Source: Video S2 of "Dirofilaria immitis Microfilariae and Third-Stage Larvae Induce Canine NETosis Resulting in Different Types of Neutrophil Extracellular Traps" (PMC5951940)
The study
The authors put larvae of the dog heartworm D. immitis (blood-stage microfilariae, which have no sheath, or the larger infective third-stage larvae) together with neutrophils isolated from dog blood. They test whether the neutrophils release extracellular traps (NETs, extracellular DNA carrying histones and granule enzymes), and whether this affects the larvae's freedom to move and their survival.

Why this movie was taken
It shows live microfilariae in coculture with canine neutrophils, and is cited where the authors discuss larval motility and survival. It is a single bright-field view in grey levels, with no fluorescent marker, so DNA is not specifically labelled. The worm-shaped bodies are the microfilariae. Frame interval, time since the start of coculture and scale are not given for this movie; no clock or scale bar is visible in the first and last frames. In the related survival assays, 50 microfilariae per sample were kept with neutrophils at 37°C for 24 to 72 h; it is unsure whether this movie comes from them.

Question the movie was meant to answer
How do the microfilariae move and behave in the presence of neutrophils and the material around them?

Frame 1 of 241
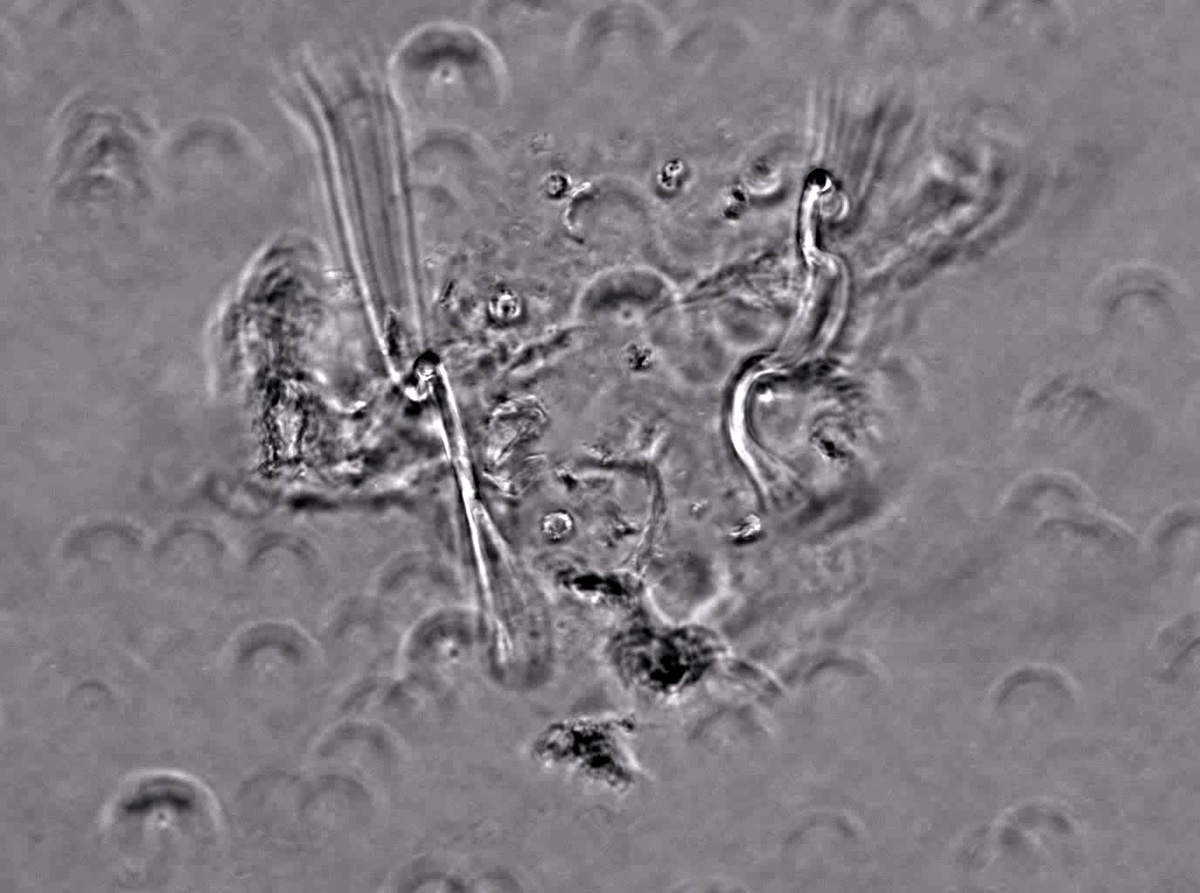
Two *Dirofilaria immitis* microfilariae appear to be alive and thrashing while parts of their bodies stay held among clumped material. Each is an unsheathed larva whose flexible cuticle encloses fluid under pressure. Longitudinal body-wall muscles contract alternately on opposite sides against this hydrostatic skeleton, sending bends along the body, which normally lets microfilariae wriggle freely in blood.

Here the free ends fan out into several faint outlines, best read as one end blurred across successive positions rather than as separate fibres, so they are probably sweeping faster than the camera resolves. The sharper stretches, at the hairpin bend of one larva and the S-curve of the other, move less, and clumps and strands lie against or near them.

The small round, granular bodies are probably neutrophils; the dark irregular masses may be aggregated cells, debris and released material. Neutrophils can bind a parasite too large to engulf and expel DNA bearing histones and granule enzymes, a sticky net that could tether it. Without a DNA label, NETs cannot be identified here. The movie can show whether the larvae keep beating, whether they travel or pivot around fixed points, and whether the attached material moves with them.

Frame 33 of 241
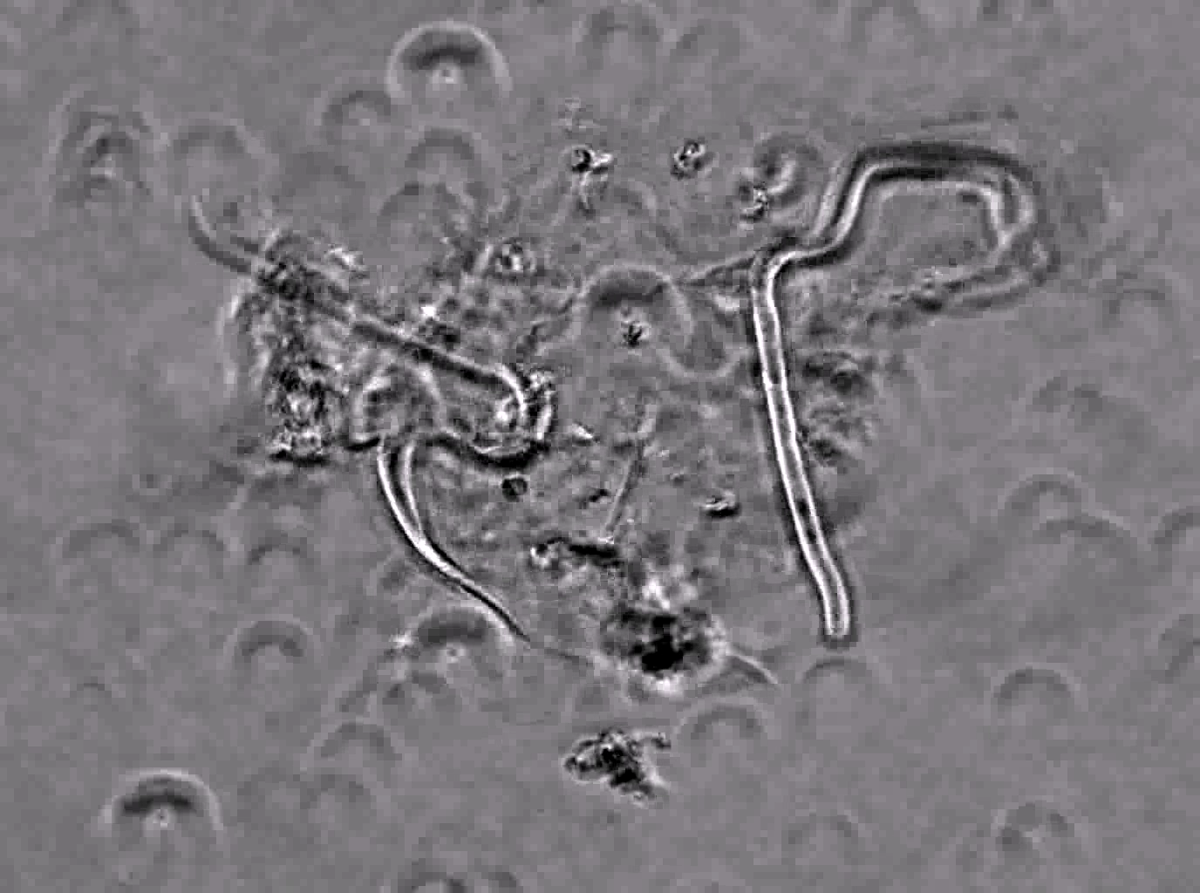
Both microfilariae keep bending vigorously yet make no sustained escape, so their muscles are working while the surrounding material probably limits their travel. One larva goes from an S-curve to a tight coil, opens into a loop, coils again, then extends a long, nearly straight stretch with an end that looks blunt. That could be the head or just a tilted or turned end, since the front of D. immitis microfilariae is conical and the tail straight [PMC3598535]. Its other part remains bent near the strands and clumped material. The second larva repeatedly folds and unfolds, finishing with a long, tapered end, probably the tail, stretched toward the dark aggregate. Such rapid reversals fit active muscle contraction better than passive drift.

The hairpin and S-curve I called less mobile were passing postures, so they do not mark fixed anchors. Small cells and clumps near the larvae shift, and a curved strand between them straightens, while the large dark aggregate stays nearly in place. The strand could be pulled through a sticky network or simply moved by stirred fluid. Local looping can also occur without tethering, and NETs remain unproven.

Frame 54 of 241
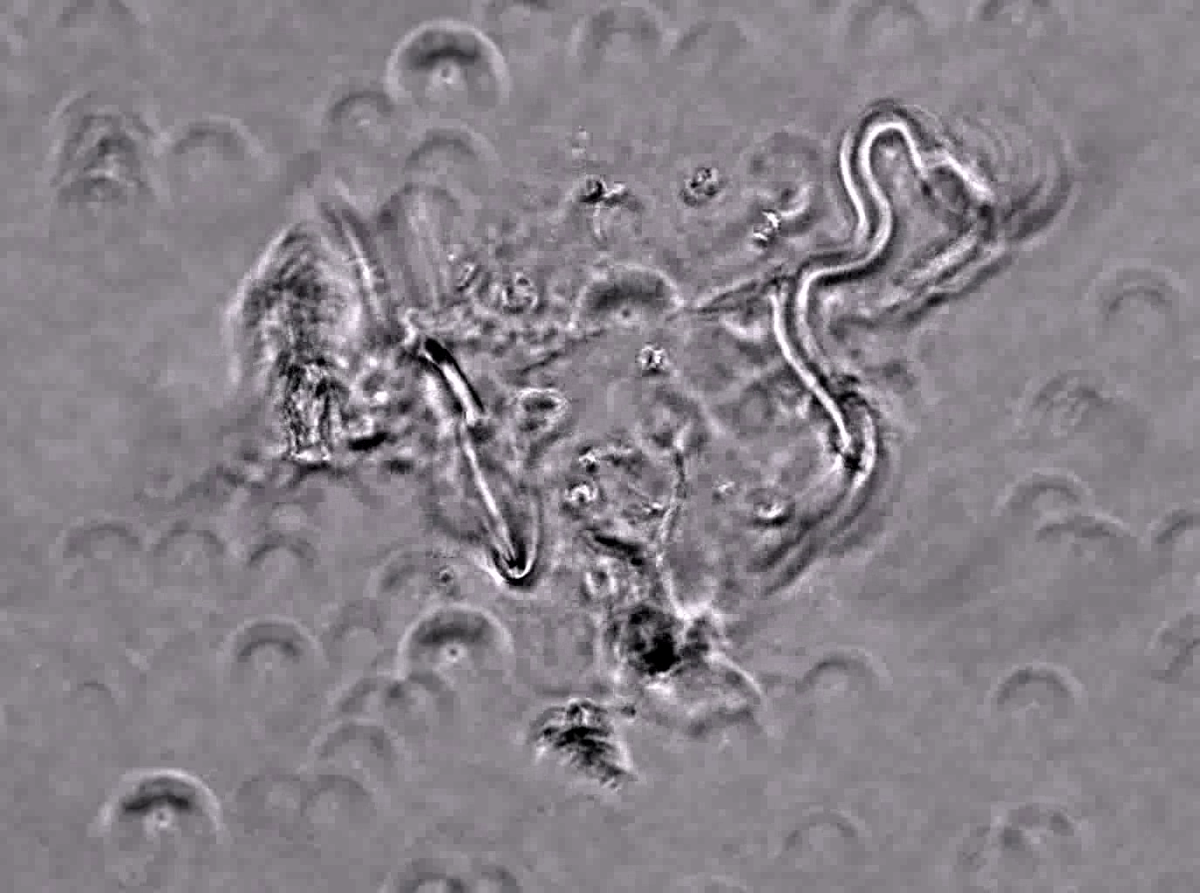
The larva farther from the large cell clump unfolds almost to full length, then sends itself into tight waves and withdraws to about where it began. Its blunt end reaches the dark aggregate and pulls away again, while the tapered end, probably the tail, swings clear of the clumps. Neither end is therefore firmly fixed, though a hold somewhere along the body remains possible. The serial bends fit alternating contraction of muscle on opposite sides, but back-and-forth waves give no net travel.

The other larva straightens partway, with a curl at one end, then doubles into a hairpin whose other end is beating by the last frame. It stays between the same clumps.

A faint strand beside the first larva's loop remains when the body leaves, so some outlines I read as a blurred end are probably separate material. The large aggregate hardly moves, while smaller pieces shift nearby. This suggests loose, deformable confinement, possibly by NETs, but it does not identify DNA.

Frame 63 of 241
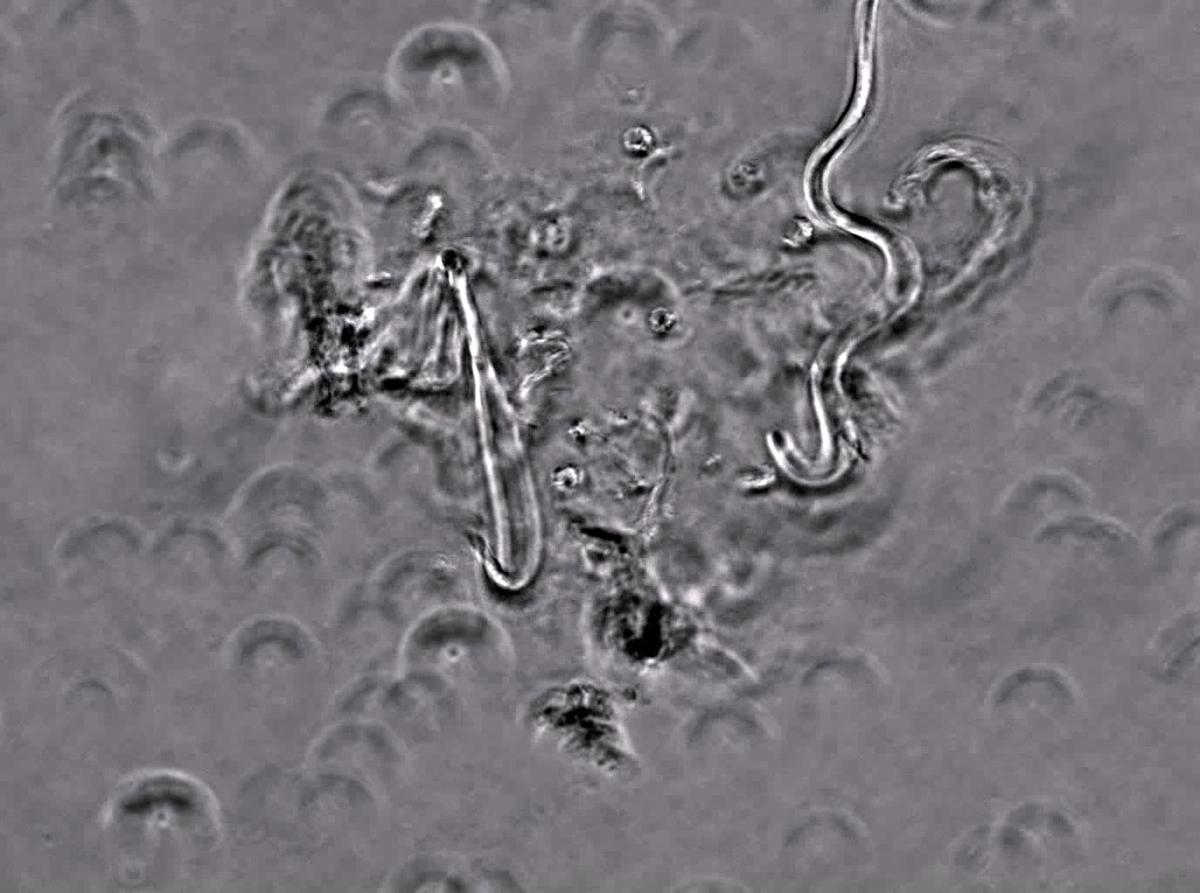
The larva farther from the large cell clump unfolds powerfully, driving one end out of view while its other end curls into a hook near the clumped material. A pale, curved band stays beside its midbody after the larva straightens, and changes shape as it moves. This supports soft, separate material, perhaps adhering to the cuticle, rather than blurred body alone. The long reach shows that any hold is loose, but with the hooked end still among the clumps, it is extension rather than escape.

The larva beside the large clump tightens and lifts its folded body abruptly. It then looks almost still, but the file repeats one picture here, so this is no evidence of a pause in muscle activity. Its upper tip or fold now meets a fan of fine lines reaching the clump, whose ragged lower part has moved toward the larva. The fan may be sticky material under tension, possibly NETs, or an end doubled back and beating too fast to resolve. The displaced clump favours mechanical coupling, though fluid stirring could also move it.

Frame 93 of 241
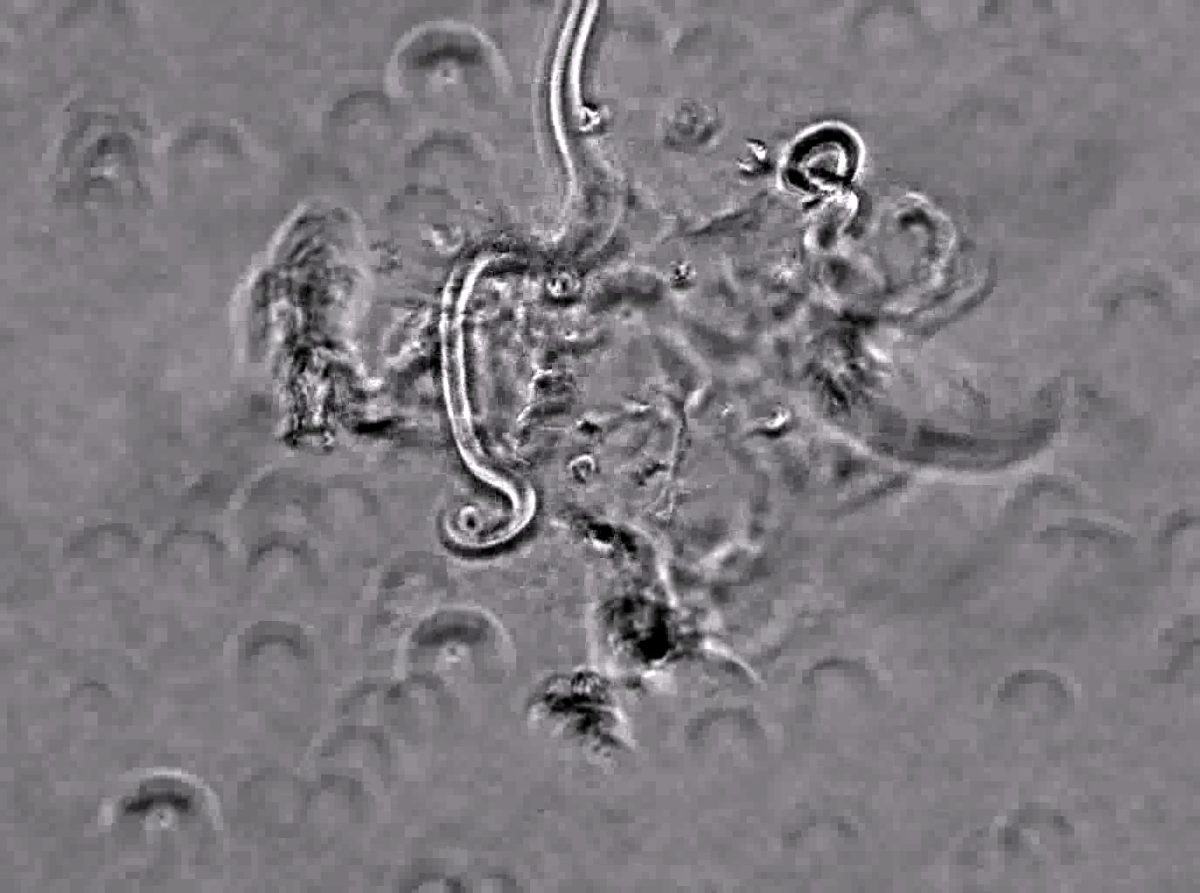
Both microfilariae still make powerful bends, and the material around them gives without releasing them. The larva beside the large clump first folds steeply out of focus among the strands. The whole web answers, as the dark aggregate and the smaller dark mass beyond it are lifted toward the web's centre and then partly fall back, while distant cells stay put. Such a haul and partial recoil fits linked, elastic material, though stirred fluid could help.

This larva then swings its upper end outward and reaches almost full length, before curling its opposite end into a tight hook. Its midbody stays at the same knot of strands running to the clump, as if pivoting there. A sticky sleeve or strand would let it extend without travelling, though brief contact could look similar. The fan I described earlier was probably partly its own doubled-back body.

The other larva withdraws its long reach, pulls its hooked end free of a dark tuft and winds that end into a ring. The tuft and pale curved band stay behind, so neither firmly holds that end. Its remaining body is blurred, probably sweeping or out of focus. NETs could supply the network, but DNA is unlabelled.

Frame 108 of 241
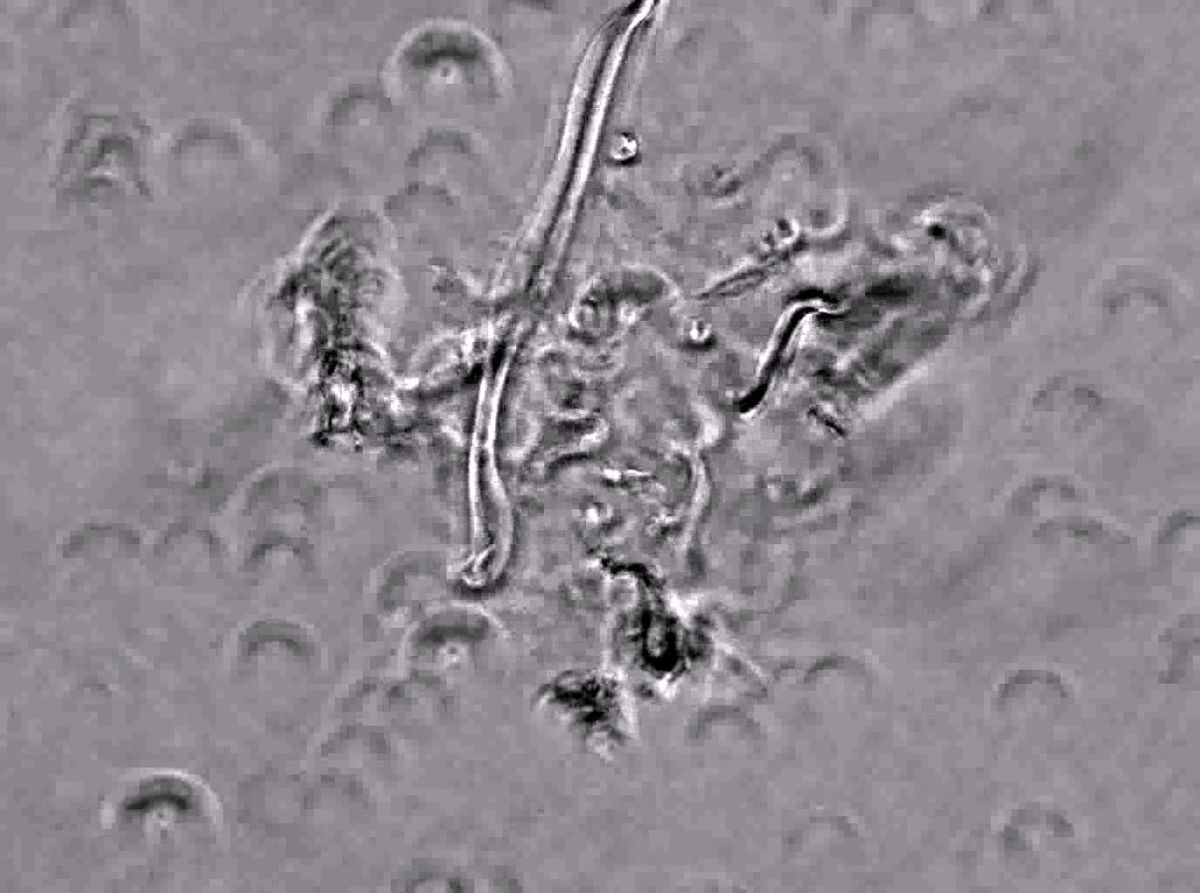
Both microfilariae keep thrashing within a deformable mass that now moves with them. The larva beside the large clump draws up into a loop and nearly straightens, then throws a broad wave and straightens again. Each time its midbody passes the same strands running to the clump. By the end the clump, strands and small cells among them have shifted toward the space between the larvae, while cells outside the mass stay put. That argues against drift of the whole view and supports mechanical linkage through sticky material, possibly NETs, though local fluid stirring may contribute.

A small cell follows this larva's side-to-side swings as the body slides lengthwise past it, so it is probably pushed or held in the network rather than fixed to the cuticle. The upper end looks tapered when fully in view. It may be the tail, but the front of D. immitis microfilariae is itself conical [PMC3598535], so this stays open.

The other larva uncoils its ring and refolds, bringing one end inward; much of its body bends out of focus. Neither larva travels away.

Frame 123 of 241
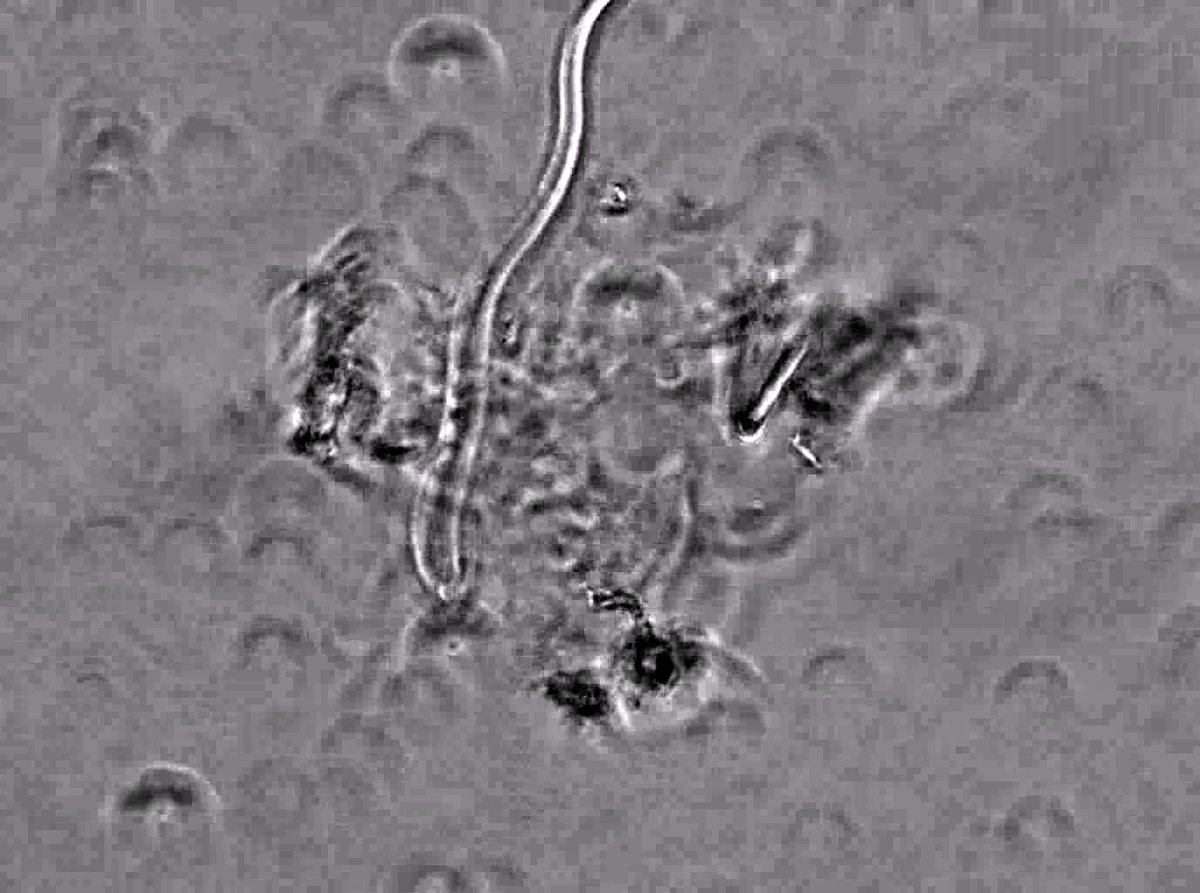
Both microfilariae remain strongly motile yet confined, bending against material that yields and partly springs back. The larva beside the large clump curls its lower end into a ring, opens it to a hook and sweeps it out straight, then folds it back alongside its own body in a narrow hairpin. Its other end repeatedly sweeps out of view. The midbody still passes the strands running to the clump, and these shift a little with it, so it is probably still pivoting in a loose, sticky hold rather than progressing. The opened hook looks tapered too, so taper alone cannot tell me which end is the tail.

The other larva flexes largely out of focus, appearing as changing kinks that end in a sharp V. A dark tuft and a strand beside it are displaced and swing partly back, while distant cells stay put. The small dark mass beyond the dark aggregate, which began well apart from it, has by now been drawn in against it. Slow gathering on top of quick recoil fits an elastic network that the strokes also rearrange. It could be NETs, though fluid stirred by the larvae could contribute, and DNA is unlabelled.

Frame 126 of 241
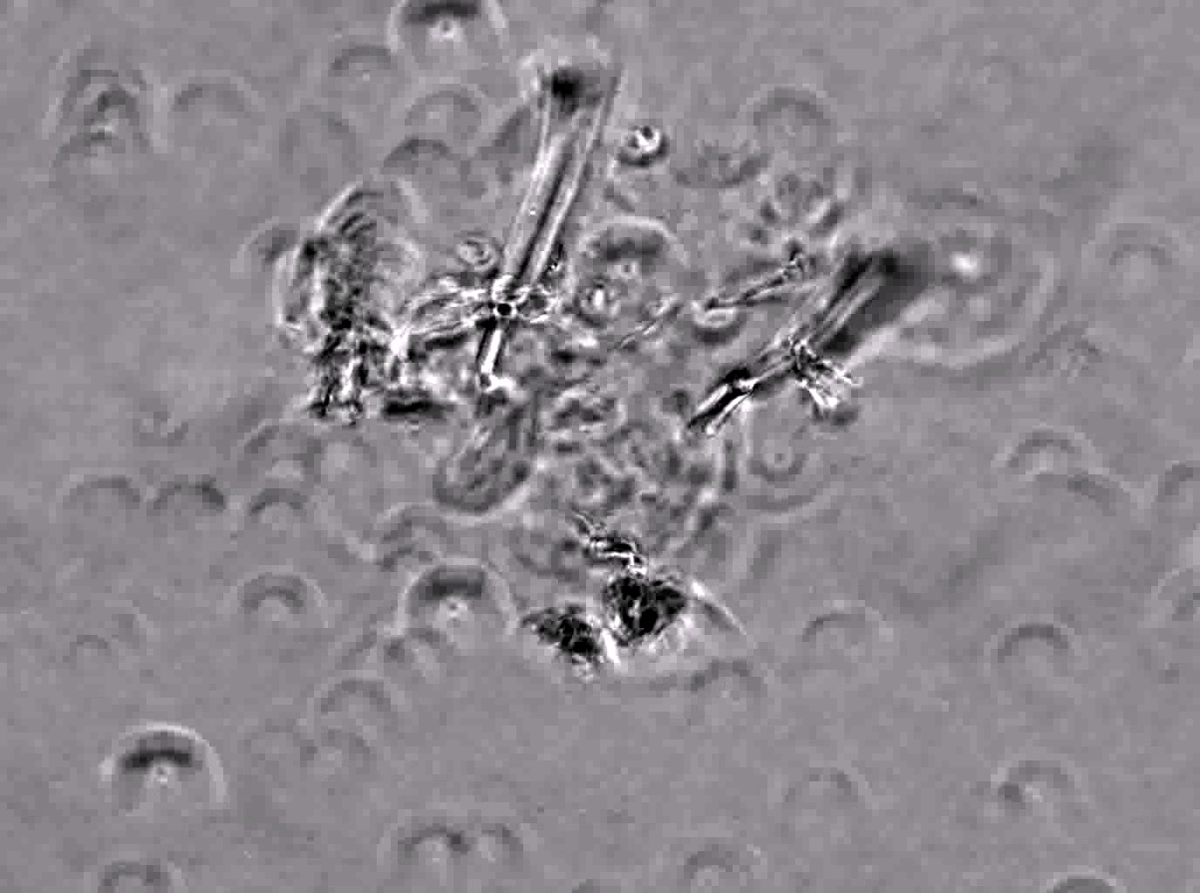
Both larvae are still bending actively, and the material around their bodies now looks more like a web that wraps them. The larva beside the large clump opens its narrow hairpin into a hook and curls its lower end tightly. It then abruptly draws its upper part back into view, with much of its body steeply tilted or out of focus. At its midbody, strands from the clump converge on a compact knot and continue across to the other side, strengthening the case for a sticky collar around which it pivots.

The other larva compresses its sharp V into kinks, then extends a straight stretch. The frayed tuft beside it shifts as the body bends and ends against its flank, so my earlier view that it is left behind no longer holds throughout.

The last step also shifts the whole field and sharpens the strands, so their sudden clarity need not mean new release. They could be NETs, but could also be cell debris or other fibrous material.

